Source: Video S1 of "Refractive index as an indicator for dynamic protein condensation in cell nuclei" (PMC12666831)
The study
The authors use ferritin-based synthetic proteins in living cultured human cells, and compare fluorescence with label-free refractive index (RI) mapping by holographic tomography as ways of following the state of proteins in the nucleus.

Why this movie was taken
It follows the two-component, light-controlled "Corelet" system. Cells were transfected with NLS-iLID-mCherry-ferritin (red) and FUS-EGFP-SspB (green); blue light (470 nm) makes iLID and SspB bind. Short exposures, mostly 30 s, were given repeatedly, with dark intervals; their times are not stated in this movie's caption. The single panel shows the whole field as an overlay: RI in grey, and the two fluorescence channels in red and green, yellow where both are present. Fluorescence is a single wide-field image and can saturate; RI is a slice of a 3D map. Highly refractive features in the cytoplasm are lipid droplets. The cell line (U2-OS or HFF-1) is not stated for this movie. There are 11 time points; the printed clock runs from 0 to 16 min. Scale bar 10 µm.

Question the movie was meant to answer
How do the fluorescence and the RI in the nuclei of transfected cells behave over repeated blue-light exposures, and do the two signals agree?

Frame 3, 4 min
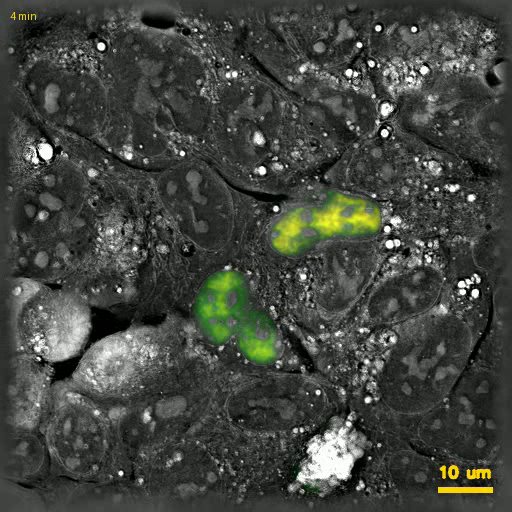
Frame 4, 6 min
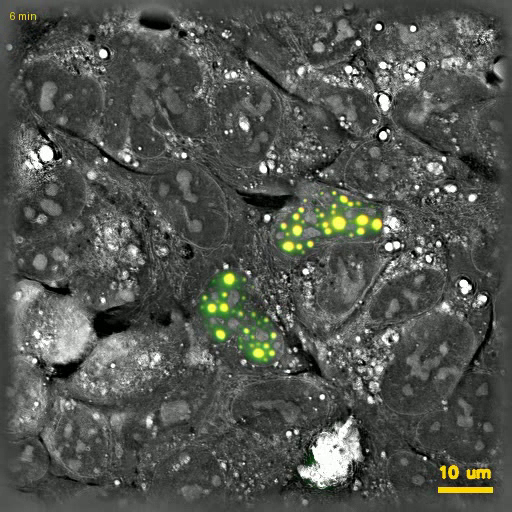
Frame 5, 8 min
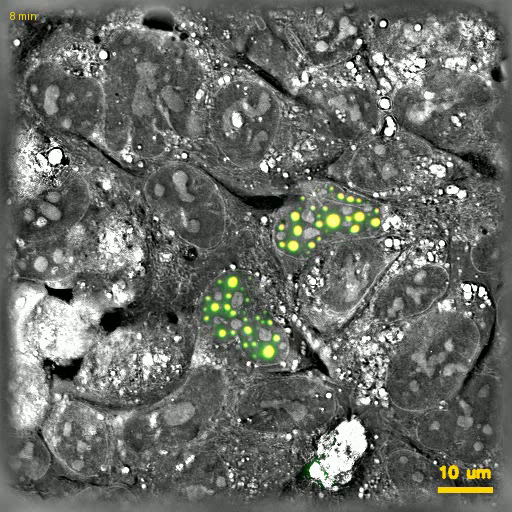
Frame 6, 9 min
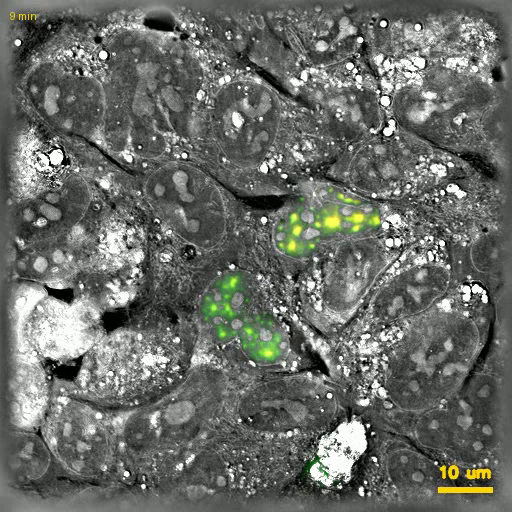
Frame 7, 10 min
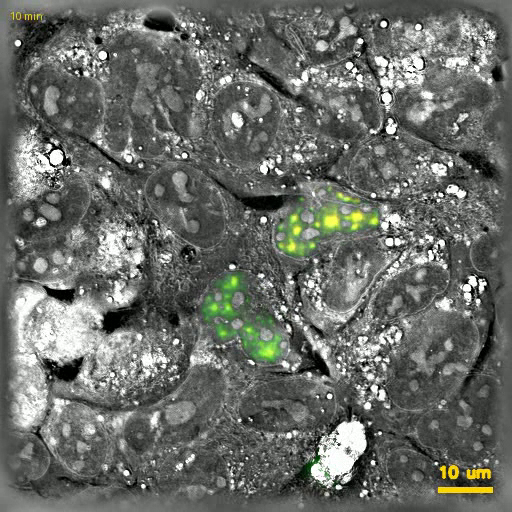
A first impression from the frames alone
RI switches nearly fully off while fluorescent patches remain. Seen: compact raised-RI spots accompany droplets at 6, 8, 12 and 13 min, whereas at 10-11 min nucleoplasm RI looks flat where EGFP and mCherry patches persist. Inference: the leftover patches may be a sparse, percolated or chromatin-held core network too dilute to add dry mass, or a dense phase replaced by an equal mass of other nuclear material. Wide-field blur, saturation and RI noise could produce part of the mismatch. This is close to the study's own question, so the contrast is probably known; the nature of the RI-silent state is not.

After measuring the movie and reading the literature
Refractive index falls where fluorescent protein lingers
In two cell nuclei of one field, droplet sites lose their raised refractive index within about a minute of darkness while some fluorescent protein stays at most of them, which the paper itself reports; the cause of the mismatch cannot be settled from these movies.

Blue light gathers ferritin and FUS constructs into nuclear droplets, and darkness releases them. The first reader saw RI spots vanish in the dark while fluorescent patches stayed. The pixels agree, and this is a main message of the source paper.

The overlay is a poor place to measure it, since compression leaks fluorescence into the grey RI signal. In separate panels of the same cells, RI fell from light to darkness at 46 of 46 droplet sites in two nuclei of one field, while EGFP contrast stayed positive at 37 of 46. Site RI was +0.017 at 8 min, about -0.017 at 9-11 min, +0.037 and +0.044 at 12-13 min and near zero at 16 min, in uncalibrated hue units. The authors' line profile shows the same under one large droplet. The fluorescence is a partial remnant: EGFP contrast fell from 67 to 28-29, and lit values were clipped.

Why RI goes silent is not settled, and the needed tests (unclipped confocal fluorescence, a chromatin label, calibrated RI) cannot be run here. I favour, at 45%, a remnant lying in chromatin-poor pockets, where leftover protein is offset by missing chromatin. Corelets are known to be excluded by chromatin, and the authors raise voids and displaced background themselves. In the dark, 41 of 46 sites read slightly below their surroundings against 56% of random positions, but only 26 of 38 against 59% when the comparison ring is tight.

Two results count against a simple additive account. A straight line relating RI to EGFP fits 8-16 min but fails when 0-6 min are added, and among dark sites brighter ones do not have higher RI; the trend is negative. The early frames register badly, which may explain the first but not the second. Blur with clipping, or the authors' loss of a connected material, remain open.

One independent cell (mmc5, tiny droplets) moves the same way but is too noisy: residual RI 0.08 (-0.45 to 0.33) against 0.34-0.38 in fluorescence. Hence 0 of 1 clear repeats.

The paper states the contrast in its abstract, text and Fig. 4 caption, plots site RI in Fig. 4B and traces it in Video S3. Figs 3, 5, 6, 8 and S5 add no dip. Fluorescent bodies without RI contrast are known for nuclear speckles and stress granules (PMC10140143). What is left as new is a tentative dip in one field, at 0.18.

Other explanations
A. Authors' view, about 20%: RI needs a connected polarizable continuum, lost when links open although concentration stays high. FOR: fast loss; RI persists after 20 min of light (Fig. 5); no positive RI-EGFP relation across dark sites. AGAINST: 'concentration stays high' rests on clipped 8-bit wide-field images, and EGFP contrast did fall. Their second option, displaced background of equal mass, overlaps with my preferred reading.

B. Blur plus clipping, about 30%: glow is partly out of focus and the remaining excess too small for RI. FOR: wide-field fluorescence against an RI slice; clipped lit values; mmc5 cannot exclude a proportional residue. AGAINST: does not by itself give a dip, but the dip depends on the annulus.

C. Overlay or compression artefact, under 5% as main cause: the blue channel is contaminated, yet the loss is in the authors' line traces and in an RI panel without overlay.

D. Focus or drift: within one pixel at 8-16 min, both nuclei agree. It may explain the early frames.

E. Bleaching: cannot make fluorescence outlast RI; droplets are bright again at 12-13 min.

F. The small dip could be a reconstruction halo or annulus effect: not excluded.

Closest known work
PMC12666831 (source, opened): reports the same observation in the same cells and both inferences offered by the first reader.

PMC10140143 (opened at search words): nearest other paper. Nuclear speckles (EGFP-SRSF2, live) and stress granules are fluorescent but invisible in RI, with total mass similar to surroundings. Same: fluorescent enrichment without RI contrast, equal-mass demixing. Differs: endogenous bodies, not remnants of a light-driven droplet.

PMC12254321 (opened at search words): FUS Corelets in U2OS generally excluded by chromatin, size negatively correlated with prior chromatin density. Differs: no RI in the passages read.

PMC12669041 (listing only, not opened): quantitative phase and RI for composition of reconstituted condensates.

Left as new: at most the tentative dip below adjacent nucleoplasm.

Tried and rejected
1) RI from the overlay blue channel: contaminated by fluorescence through compression.
2) Sites from the mmc4 composite: clipped green minus blue is forced to anticorrelate with RI; redone with pure channels (then 30).
3) Early-frame registration failed; redone in a check, still weak.
4) mmc5 first pass was misaligned by about 2 px; redone; underpowered.
5) 'RI is linear in fluorescence with a negative offset', stressed in my first draft: withdrawn as a general claim. It fails for all 11 frames and has the wrong sign across dark sites.
6) Absolute RI or mg/ml not attempted: no calibrated raw data.

